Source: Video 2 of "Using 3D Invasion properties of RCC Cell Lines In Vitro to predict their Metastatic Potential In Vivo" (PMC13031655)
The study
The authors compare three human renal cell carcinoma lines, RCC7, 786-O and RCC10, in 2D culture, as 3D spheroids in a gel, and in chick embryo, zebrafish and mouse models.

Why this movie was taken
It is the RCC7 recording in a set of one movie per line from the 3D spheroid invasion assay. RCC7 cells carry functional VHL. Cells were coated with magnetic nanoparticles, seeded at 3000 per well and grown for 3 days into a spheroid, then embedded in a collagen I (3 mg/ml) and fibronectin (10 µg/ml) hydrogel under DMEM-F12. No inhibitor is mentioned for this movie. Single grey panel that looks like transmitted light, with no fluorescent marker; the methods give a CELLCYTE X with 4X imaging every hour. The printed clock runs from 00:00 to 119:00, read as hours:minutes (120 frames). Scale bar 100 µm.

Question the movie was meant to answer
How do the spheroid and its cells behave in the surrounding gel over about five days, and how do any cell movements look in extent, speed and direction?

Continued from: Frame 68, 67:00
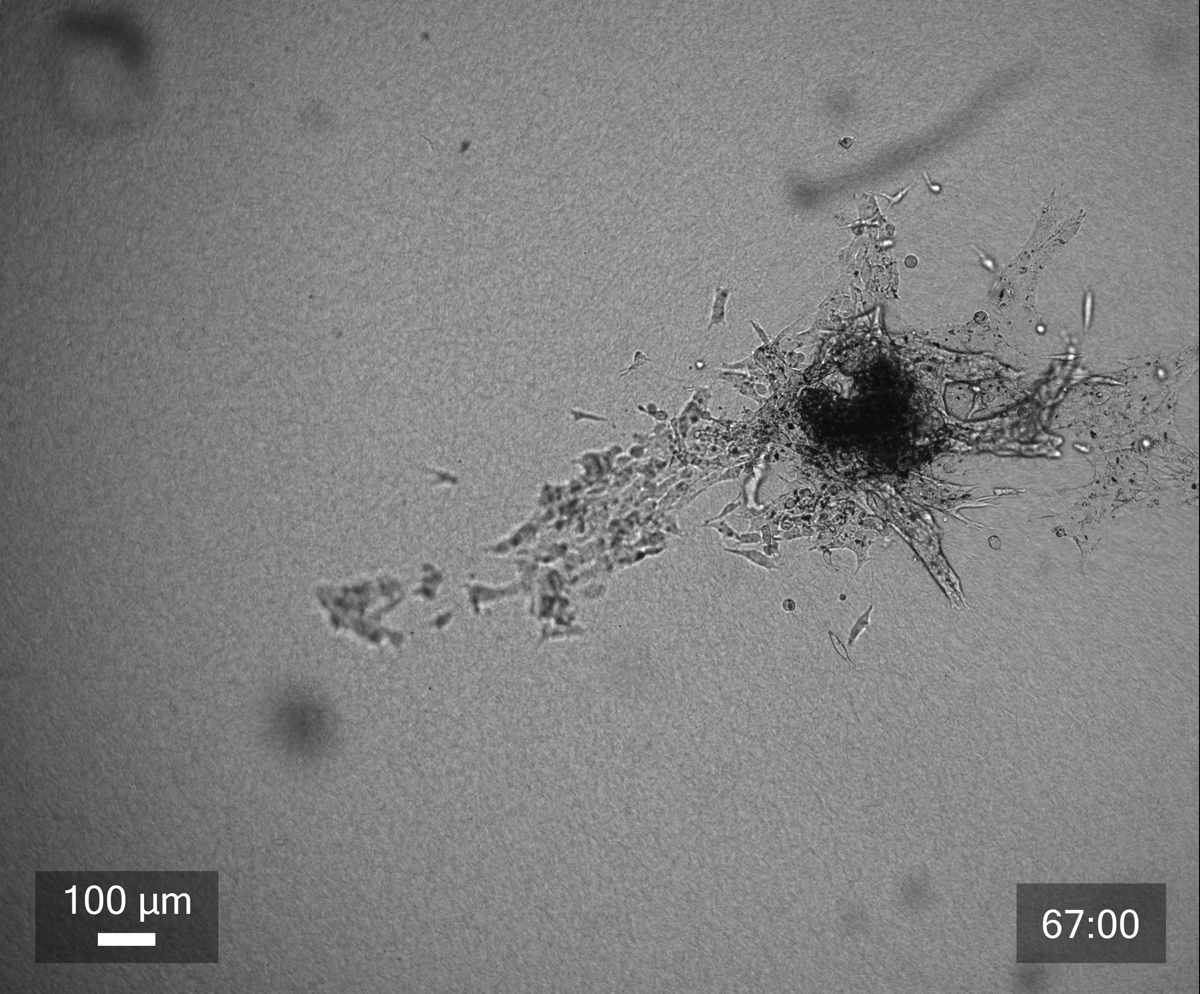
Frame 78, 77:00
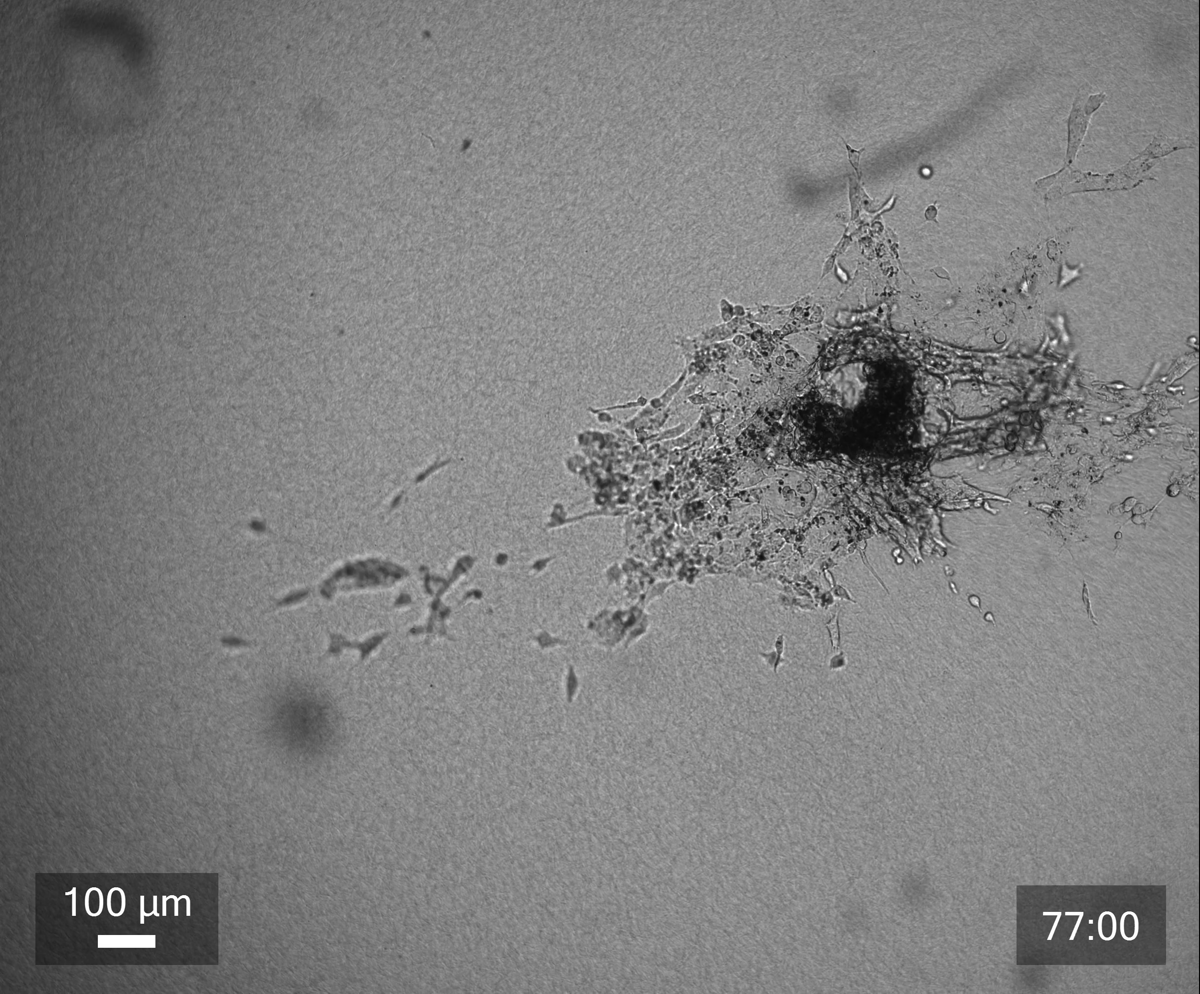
The lower-left RCC7 front splits into two populations that move apart. The detached leaders break up into scattered spindle cells; the farthest reach roughly 1.1 mm from the core, a net advance near 15–20 µm/h. One compact cluster remains among them and drifts inward again after about 74:00, so direction varies between neighbours. The sheet behind falls back about 150 µm, mostly after 70:00. So gradual a withdrawal suggests cells crawling back or contracting together, not elastic recoil, and shows that separation is not just leaders outpacing followers.

Meanwhile cells from the core's left rim and underside fill the gaps, merging into one granular fan about 500 µm wide. The thick lower strand shortens from about 70:00, leaving a row of rounded cells along its former path, probably shed from its tip. Thin cells at the upper right detach and advance about 20 µm/h. The core's central gap enlarges as its dense part shrinks, consistent with continued departure, though death remains possible.

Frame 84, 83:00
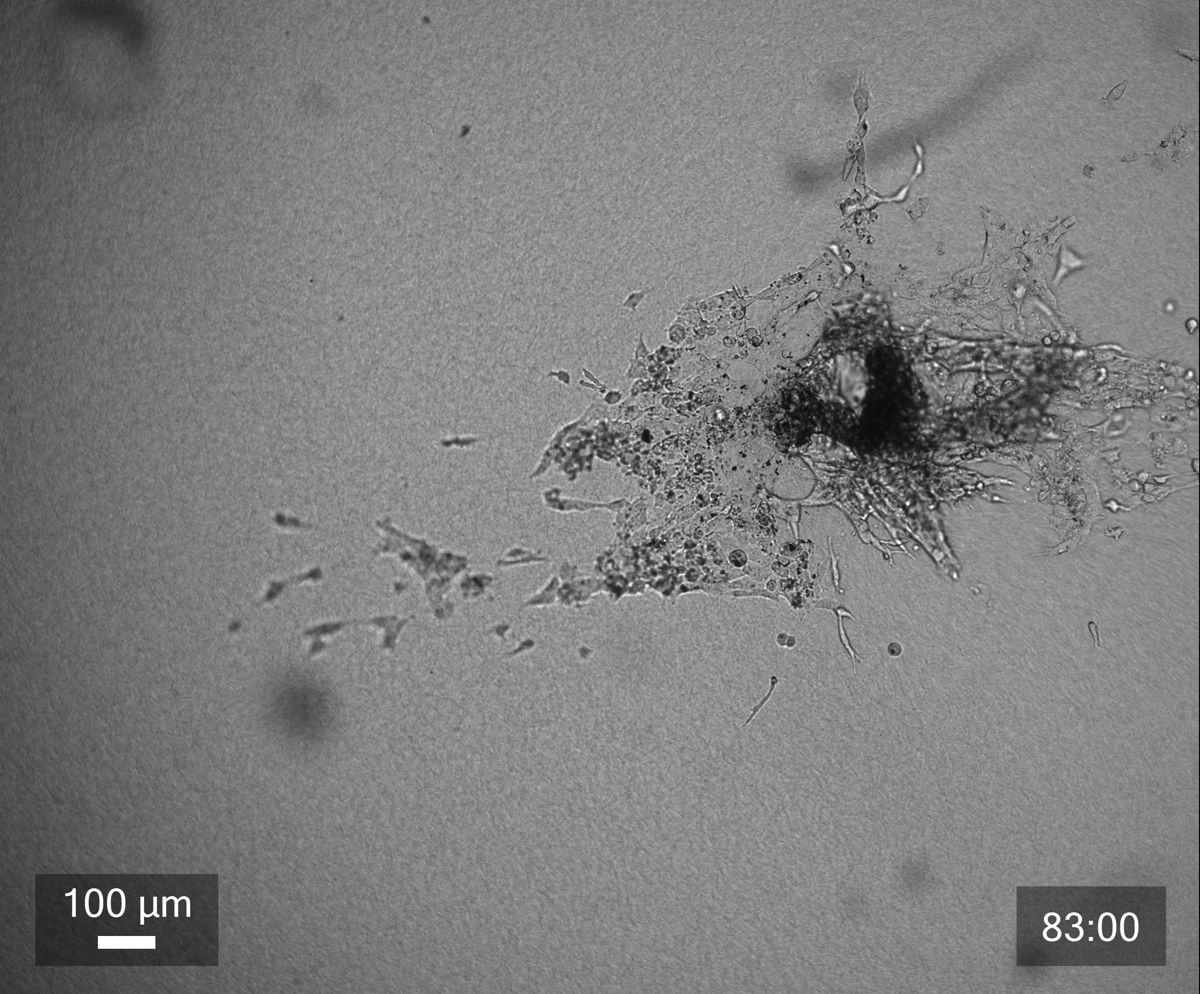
The RCC7 leaders stop gaining ground and the two lower-left populations come back together, so the separation I described at 77:00 was temporary. The farthest cells stay near 1.1 mm from the core, while the compact detached cluster loosens and moves about 100 µm inward. Elongated cells bridge much of the gap around 79:00–80:00, some apparently rejoining the sheet, whose lower tip advances again by roughly 100 µm. This two-way movement fits persistent motility with weak directional bias; contact or matrix tension could help neighbours find each other, but that is a guess.

The fan meanwhile thins next to the core, and a smooth-edged clearing opens beneath it, as a lump of the dense core partly separates. Outward crawling probably drains this region faster than it is refilled, though death could contribute. Elsewhere, the upper strand extends about 90 µm. A rounded pair below the sheet may be a recent division.

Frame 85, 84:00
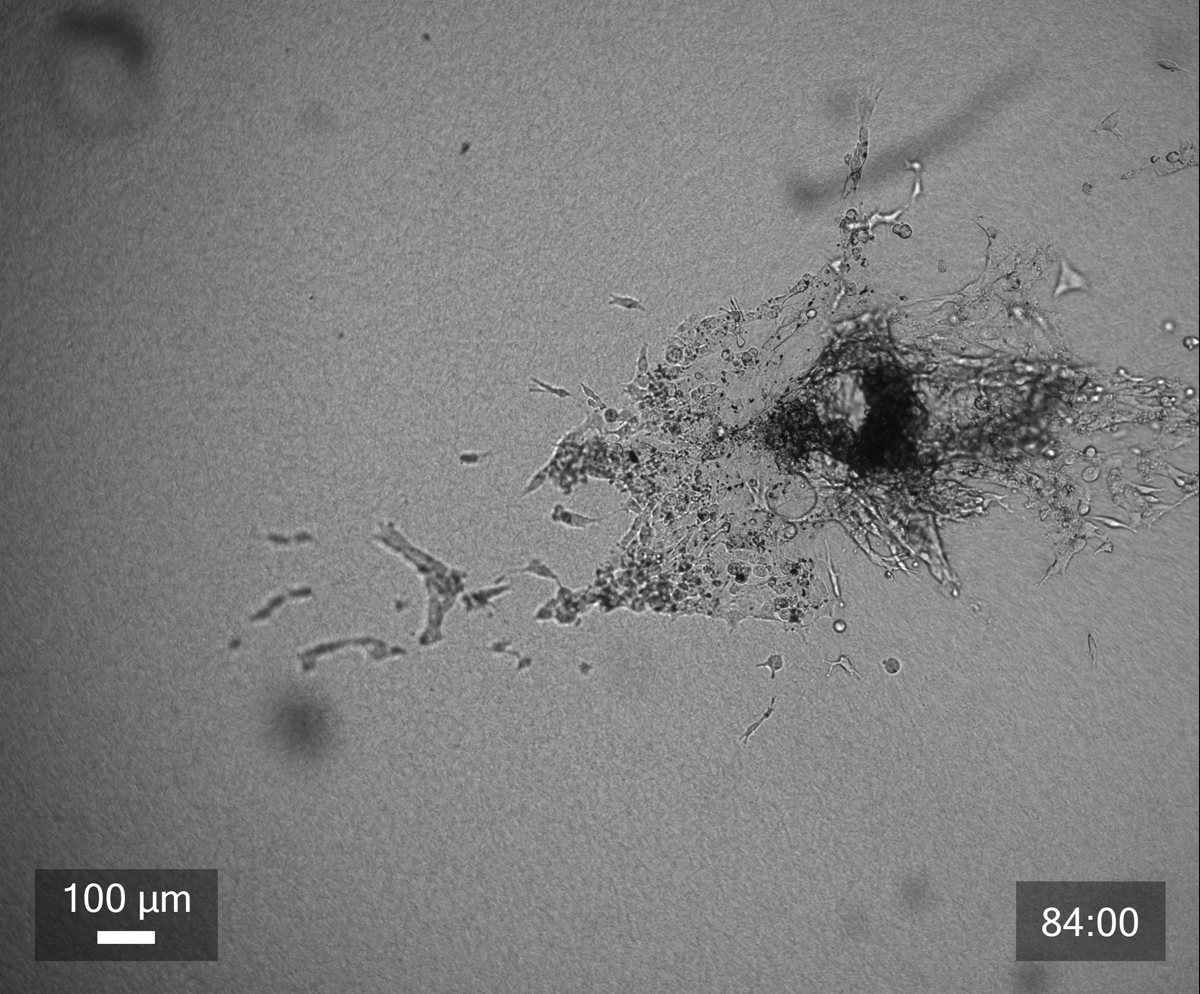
The RCC7 leaders mostly change shape and partners rather than gain ground, which supports weakly directed motility. Once the shared drift is discounted, the farthest cells stay near 1.1 mm from the core. The loosened cluster stretches into a slender branched group, and two neighbouring cells join end to end, so contacts among the leaders remain reversible. Exchange also continues at the sheet's edge: one cell that trailed a process back to it comes free, while another now touches its lower tip.

Near the upper strand, a flattened cell is replaced by a rounded doublet, probably a division, though two detaching cells could look alike. The pair below the sheet now appears as one rounded cell with a short process, so division there is less certain.

The core keeps its openings. Granular material and slender cells now lie in or beside the smooth-edged clearing, so my drainage reading is weaker; its circular outline could instead mark a fluid-filled space or bubble.

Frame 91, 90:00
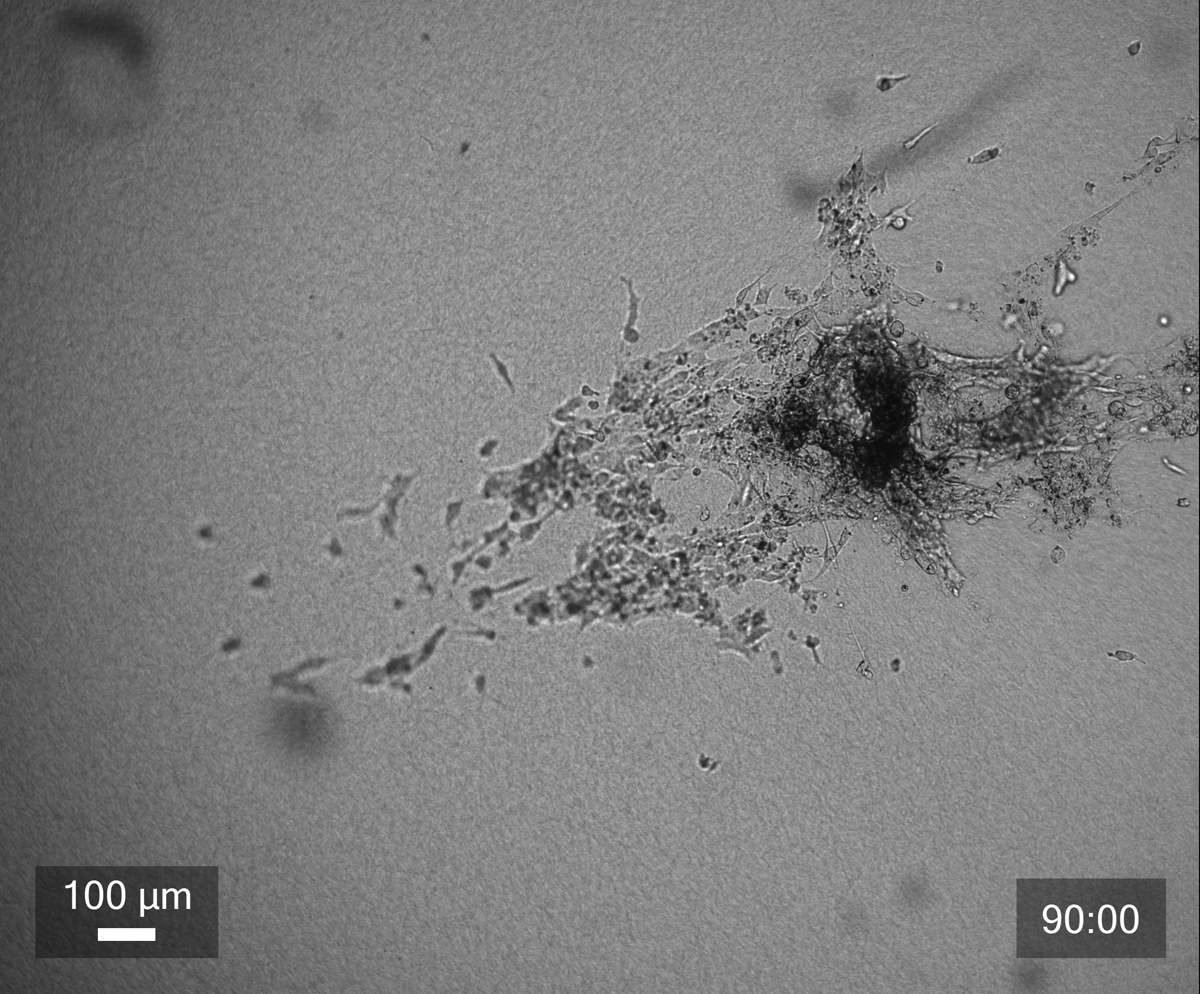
The RCC7 cells advance as chains that keep forming and breaking. The detached leaders join into one long chain by 85:00–86:00, which parts by 88:00. The front gains little ground, and several farthest cells end small and rounded. Behind them, the sheet's upper arm sends cells about 150 µm farther out while the lower tip barely advances. From 88:00 a gap opens between the arms and many upper-arm cells line up along the outward direction, so traction is probably pulling the fan into cords.

The upper strand sheds its tip cell by 86:00, then shortens by roughly 100 µm into a clump as spindle cells scatter beyond it. Below the sheet, the body that read as one cell at 84:00 elongates and is two rounded bodies by 88:00, so the division suspected at 83:00 becomes likelier. A farther free cell looks double at 88:00–89:00 only because it retracts beside a small rounded body it already carried. Elongated cells on the right flank give way to granular material, through retraction, death or a focus change.

The smooth round outline is still clear at 88:00 with granular material inside it, and only faint from 89:00; the core's central gap partly darkens. Neither reflects steady drainage; cells may be re-covering the gap, although focus shifts too.

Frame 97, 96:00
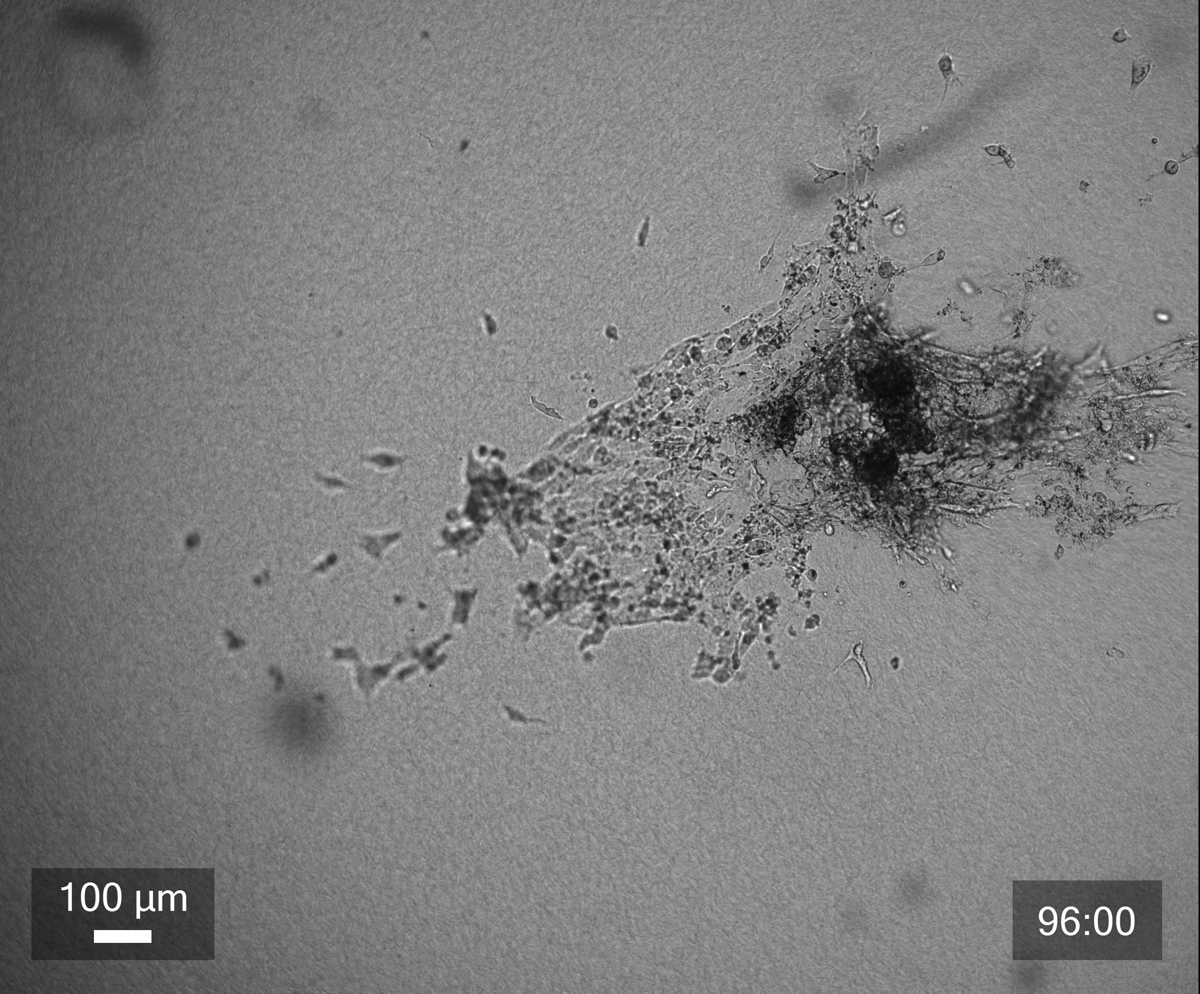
The RCC7 sheet on the lower left now consolidates rather than advances. Its upper-arm tip gathers into a dense knot by 93:00–94:00, while the edge linking it to the upper strand draws nearly straight. The gap between the arms fills with loosely packed cells by 95:00–96:00. This suggests neighbours holding contacts under shared tension, probably actomyosin-driven, as others crawl into the gap. The farthest leaders stay near 1.1 mm out, and the branched group among them separates into single cells.

Movement remains two-way: a free cell below the sheet crawls inward about 120 µm at roughly 30 µm/h and meets a small outgoing strand around 95:00. The upper strand regrows about 70 µm as flattened cells spread from its clump, whereas a long right-hand cord breaks up. Elongated right-flank cells are distinct again, so focus explains part of their earlier loss, though persistent granular material may include dead cells.

The core's gap clears again and opens downward as its dense part pulls into rounded lumps, so my re-covering idea did not hold.

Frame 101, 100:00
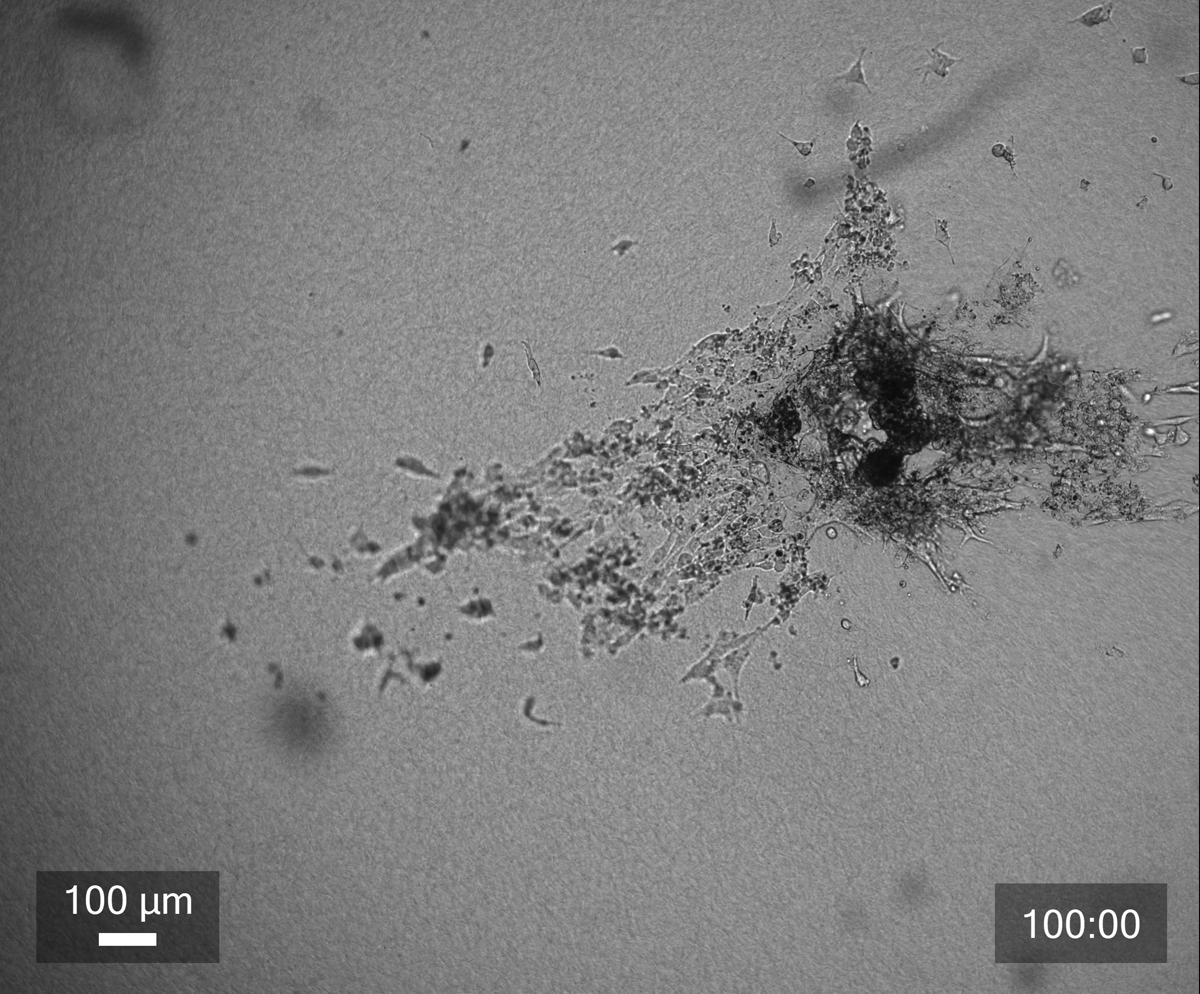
The RCC7 sheet gives up its brief consolidation, as the knot at its upper tip moves outward again while the edge behind it breaks. Elongated cells extend from the knot from 97:00, and its tip gains about 120 µm by 100:00 (roughly 30 µm/h), perhaps partly by picking up loose cells. The straight edge becomes ragged as spindle cells work free of it from 97:00, so the shared tension I proposed was at most transient. The lower arm instead draws back some 40–50 µm into packed, rounded cells, while spread cells below it advance on a thin tether.

The upper strand lengthens until about 98:00, then sheds its leading cells and shortens, repeating its earlier cycle. Leaders briefly rejoin as a chain at 97:00, then contract into clumps without gaining ground.

The core's lower lump rounds further and openings widen beside it. Beneath it the round outline can be traced again in its former place, so it had been obscured rather than lost. A second smooth arc below it, along the free margin of the cells, bends over a small rounded body, as a taut edge would.

